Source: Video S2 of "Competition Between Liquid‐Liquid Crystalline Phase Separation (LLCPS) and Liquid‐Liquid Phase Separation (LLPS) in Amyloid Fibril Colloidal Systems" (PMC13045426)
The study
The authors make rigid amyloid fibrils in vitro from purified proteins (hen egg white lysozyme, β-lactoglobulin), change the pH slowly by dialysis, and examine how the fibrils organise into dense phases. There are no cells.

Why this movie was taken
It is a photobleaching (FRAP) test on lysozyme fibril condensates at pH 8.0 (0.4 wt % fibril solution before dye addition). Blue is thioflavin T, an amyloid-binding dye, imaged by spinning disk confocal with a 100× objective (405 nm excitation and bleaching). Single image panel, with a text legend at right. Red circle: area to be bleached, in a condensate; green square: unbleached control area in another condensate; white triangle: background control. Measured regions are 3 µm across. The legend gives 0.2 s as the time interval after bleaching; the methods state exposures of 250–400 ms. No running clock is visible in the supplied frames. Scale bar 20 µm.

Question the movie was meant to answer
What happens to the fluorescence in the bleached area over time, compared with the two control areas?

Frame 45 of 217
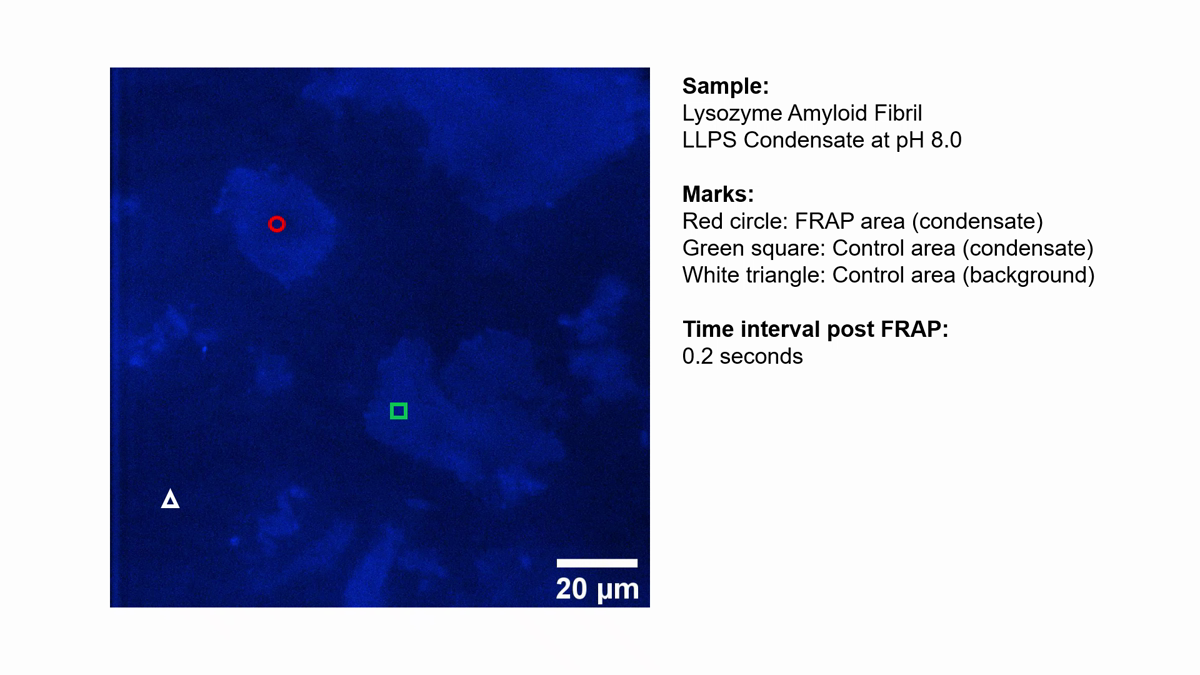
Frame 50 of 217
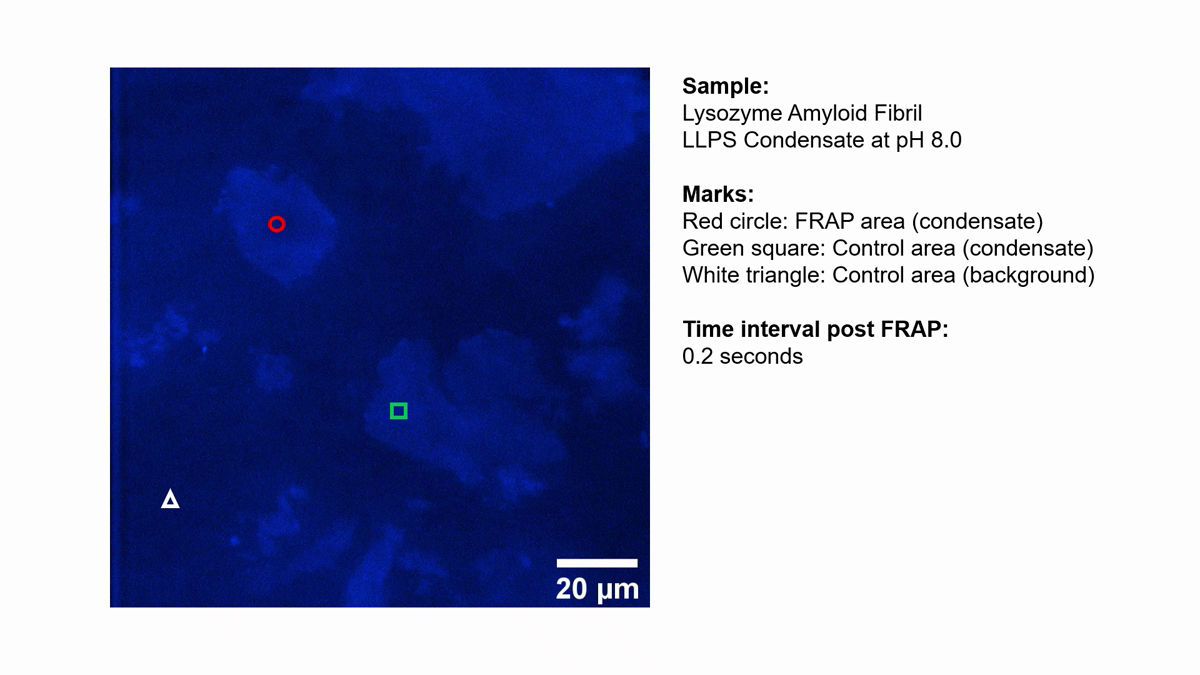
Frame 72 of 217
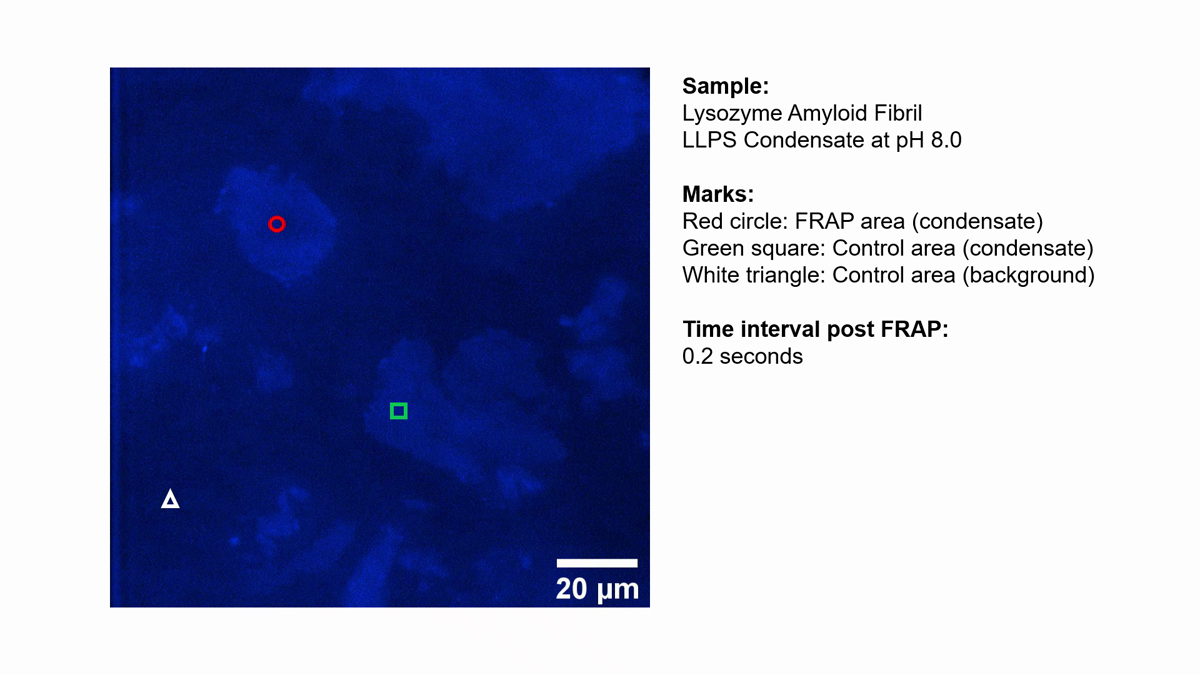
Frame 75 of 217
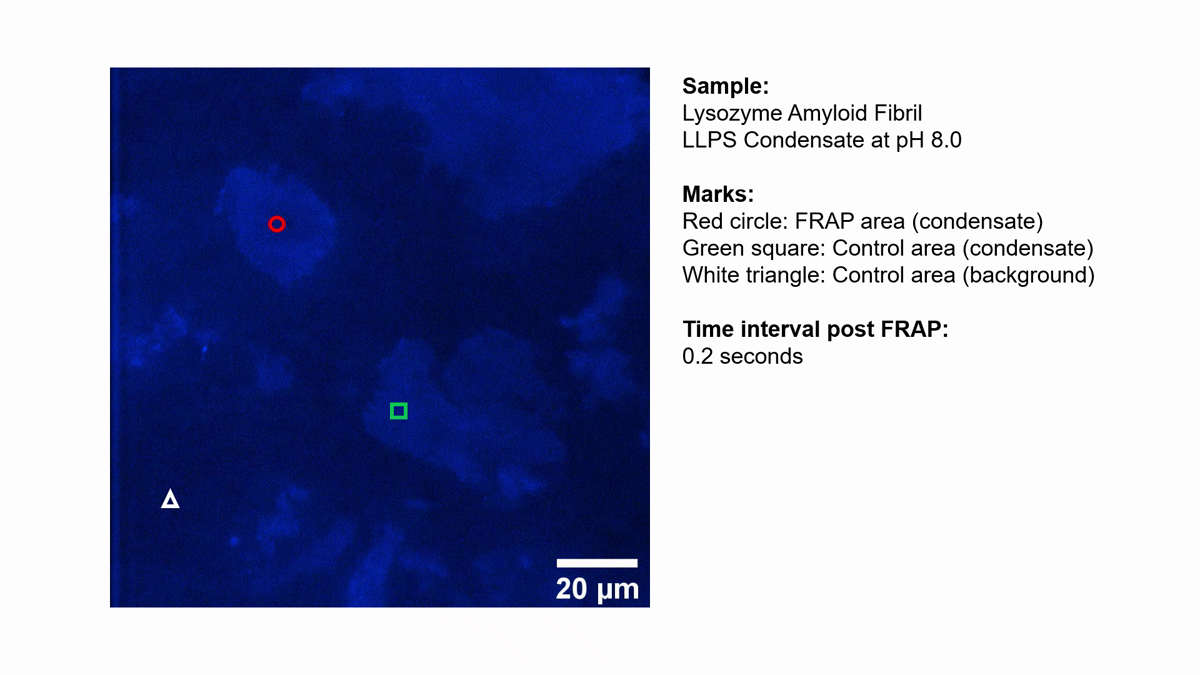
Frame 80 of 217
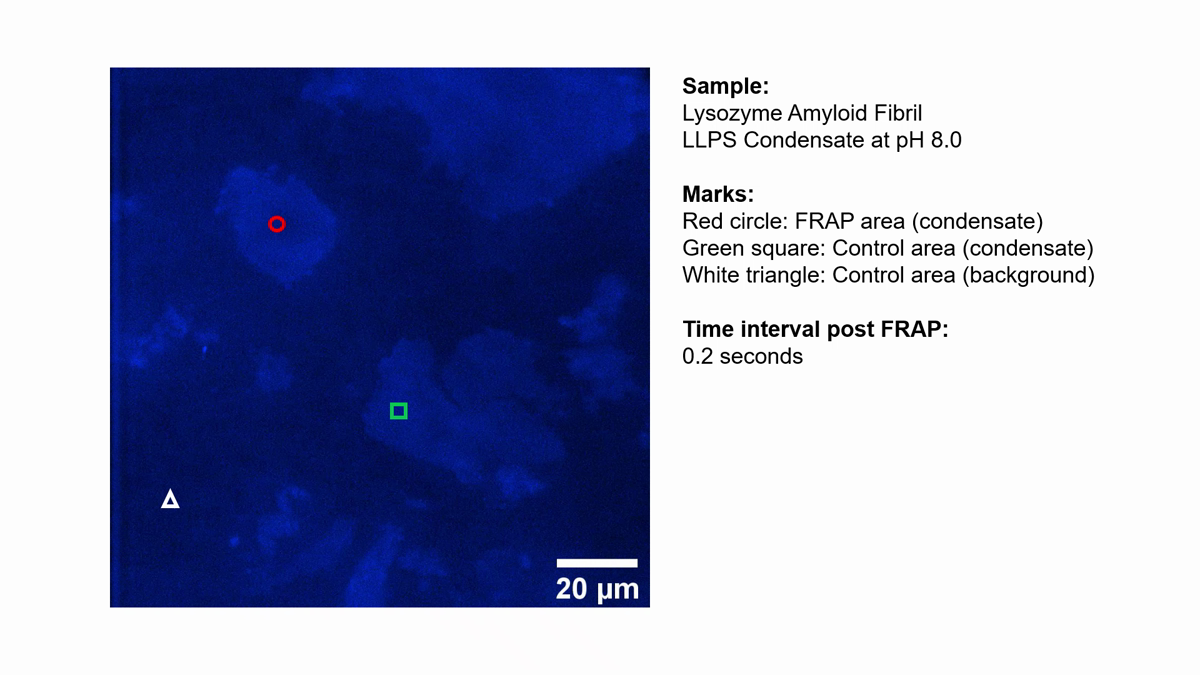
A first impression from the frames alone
The early thioflavin T return has similar fractions in core, rims and nearby solution, with no front and no narrowing of the dim zone. Measured in the notes: about a quarter of the loss at the spot, and a third or more farther out, returned within about 2 s, then stopped. The core kept its width of about 11 µm and the target's summed signal rose, so mixing within the target cannot explain the return. Diffusion of labelled fibrils should act first at the edge of the zone. Inference: the return is local. Thioflavin T may be leaving a reversible dark state, or a limited pool of intact dye may bind from outside. If it is a dark state, part of the apparent FRAP recovery is not transport, which matters for using such curves as evidence of liquidity.

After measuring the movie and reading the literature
Bleached amyloid glow returns everywhere at one rate
In one filmed bleaching event, the amyloid dye dimmed across a zone far wider than the marked circle and part of the glow came back at about the same rate throughout, a pattern that fits the dye itself recovering better than fibrils flowing in.

The test that would settle the cause, a fixed or wholly bleached condensate, is not in this paper's movies. What follows rests on one bleach event at pH 8 and, in part, one at pH 2.

Fluorescence recovery is used in this study to argue that fibrils move inside condensates. Movement leaves a spatial mark: bright material enters the core while the outskirts dim and the zone widens. That mark is missing here.

The movie holds 52 acquisitions, with the bleach between frames 40 and 41 and a looped last frame. The circle is 3 µm across, yet loss halves only at about 8 µm. Out to 20 µm the loss follows local brightness, so it is mostly real bleaching there; evidence is patchier to 30 µm and absent beyond.

About a quarter of the loss returns in the core and 0.40 at 10-13 µm. All nine rings share a time constant of 5-8 acquisitions, with no edge-first order, and the target's summed signal regains 34% of its loss. 'Similar fractions' is therefore only roughly right, and the zone narrows slightly.

Local recovery with one fraction and one rate fits the rings well (chi2 229 for 320 points). Lateral diffusion, even with an immobile share, fits much worse at fibril-like values (581 or more) and worse at its best, 20 µm²/acquisition (379). The same test picked diffusion in five of five synthetic diffusing data sets. Fast dye diffusion fails mainly in outer rings, where haze and normalisation matter most, so I do not exclude it as a part.

At pH 2 the return is again uniform near the target, 0.58-0.61 from 3 to 22 µm. Farther out it slows and loss spreads, so something moves there; lacking an unbleached reference, I leave that open.

Inference: the dye sets most of the return. Thioflavin T on amyloid is known to recover from long dark states, helped by 405 nm light, and to bind transiently. These movies cannot tell dark-state return from exchange with unbound dye, nor fully exclude supply from other focal planes.

The paper plots the circle's recovery, uses the circle's radius in a diffusion formula and concludes fluid-like behaviour. I found no radial analysis or dye control in text or supplement. Its fits imply about 7 s, so 'within 2 s' from the legend's 0.2 s is doubtful.

False mobility from dye photophysics is known; applying that to thioflavin T condensates is what is left as new. It does not show that the condensates are solid.

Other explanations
1. Lateral fibril diffusion (the paper's reading) as main cause: about 5%. For: fibrils diffuse by DLS and condensates coalesce on centrifugation. Against: chi2 581 or worse at fibril values even with an immobile fraction; summed target signal rises. A small share is allowed by the 1 µm blur result.
2. Fast lateral dye diffusion with an immobile fraction: about 5% alone. D near 20 µm²/acquisition with 36% mobile is the best diffusion fit and matches the core fraction (0.33 versus 0.26), so it is not wildly off; it fails in the outer rings (0.06-0.20 versus 0.40-0.48), where haze and normalisation matter most. Mixed with local exchange it stays open.
3. Supply from above and below the plane: about 7%. Untested, single plane. Fibrils look too slow for a zone this wide (inference); fast axial dye merges with exchange.
4. Haze copying the core: below 5% as sole cause; loss and gain scale with local brightness at 12-20 µm, but the gain beyond 20 µm does not pass this test.
5. Flicker, normalisation or loop artefact: below 3%; four normalisations agree on a rise from core to 13 µm.

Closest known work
Nearest opened: PMC11299178, ThT on amyloid may enter a long dark state; it recovers under 405 nm light and slowly by itself; transient binding also discussed. Same: dye, amyloid, reversible loss. Differs: single molecules on α-synuclein/Aβ, no FRAP, no condensates.
PMC4169462 (opened): wholly bleached H2B-GFP nuclei still recover 6.5-16% by photoswitching. Same false mobility; different fluorophore.
PMC5624930 (opened): ThT on insulin fibrils driven into dark states, reactivated at 405 nm; special buffers, high power.
PMC12723734 (opened): transient binding of Nile blue on curli, citing ThT; no FRAP.
PMC8294575 (opened): FRAP of covalently labelled droplets; ThT only as an assay.
PMC6428420 (Spehar 2018): requested, not available, unread.
PMC4936743 (abstract only): one bleach geometry does not prove diffusion.
Left as new: a spatial test of the return in ThT-stained amyloid condensates; none found in checks.

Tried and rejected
Movie frames as time points: rejected, they repeat 52 acquisitions. My first diffusion test had no immobile fraction and would have wrongly excluded fast diffusion; replaced by a check, which allows one and has positive controls. The local model with a free fraction per ring also fits synthetic slow diffusion (310 versus 317), so only the single-fraction local model is used as evidence. Un-normalised sums: too much flicker (sd 20 versus 6.6; raw target return 26% versus 34%). S1 as pure diffusion: D about 50 µm²/s matches the core but under-predicts mid-radius return at 2 s (25 µm: 0.43 modelled, 0.37 observed). S1 far-field rise as proof of dye transport: not accepted, no unbleached reference, and the lower-left corner keeps rising as imaging bleaching would. S1 loops after frame 135.

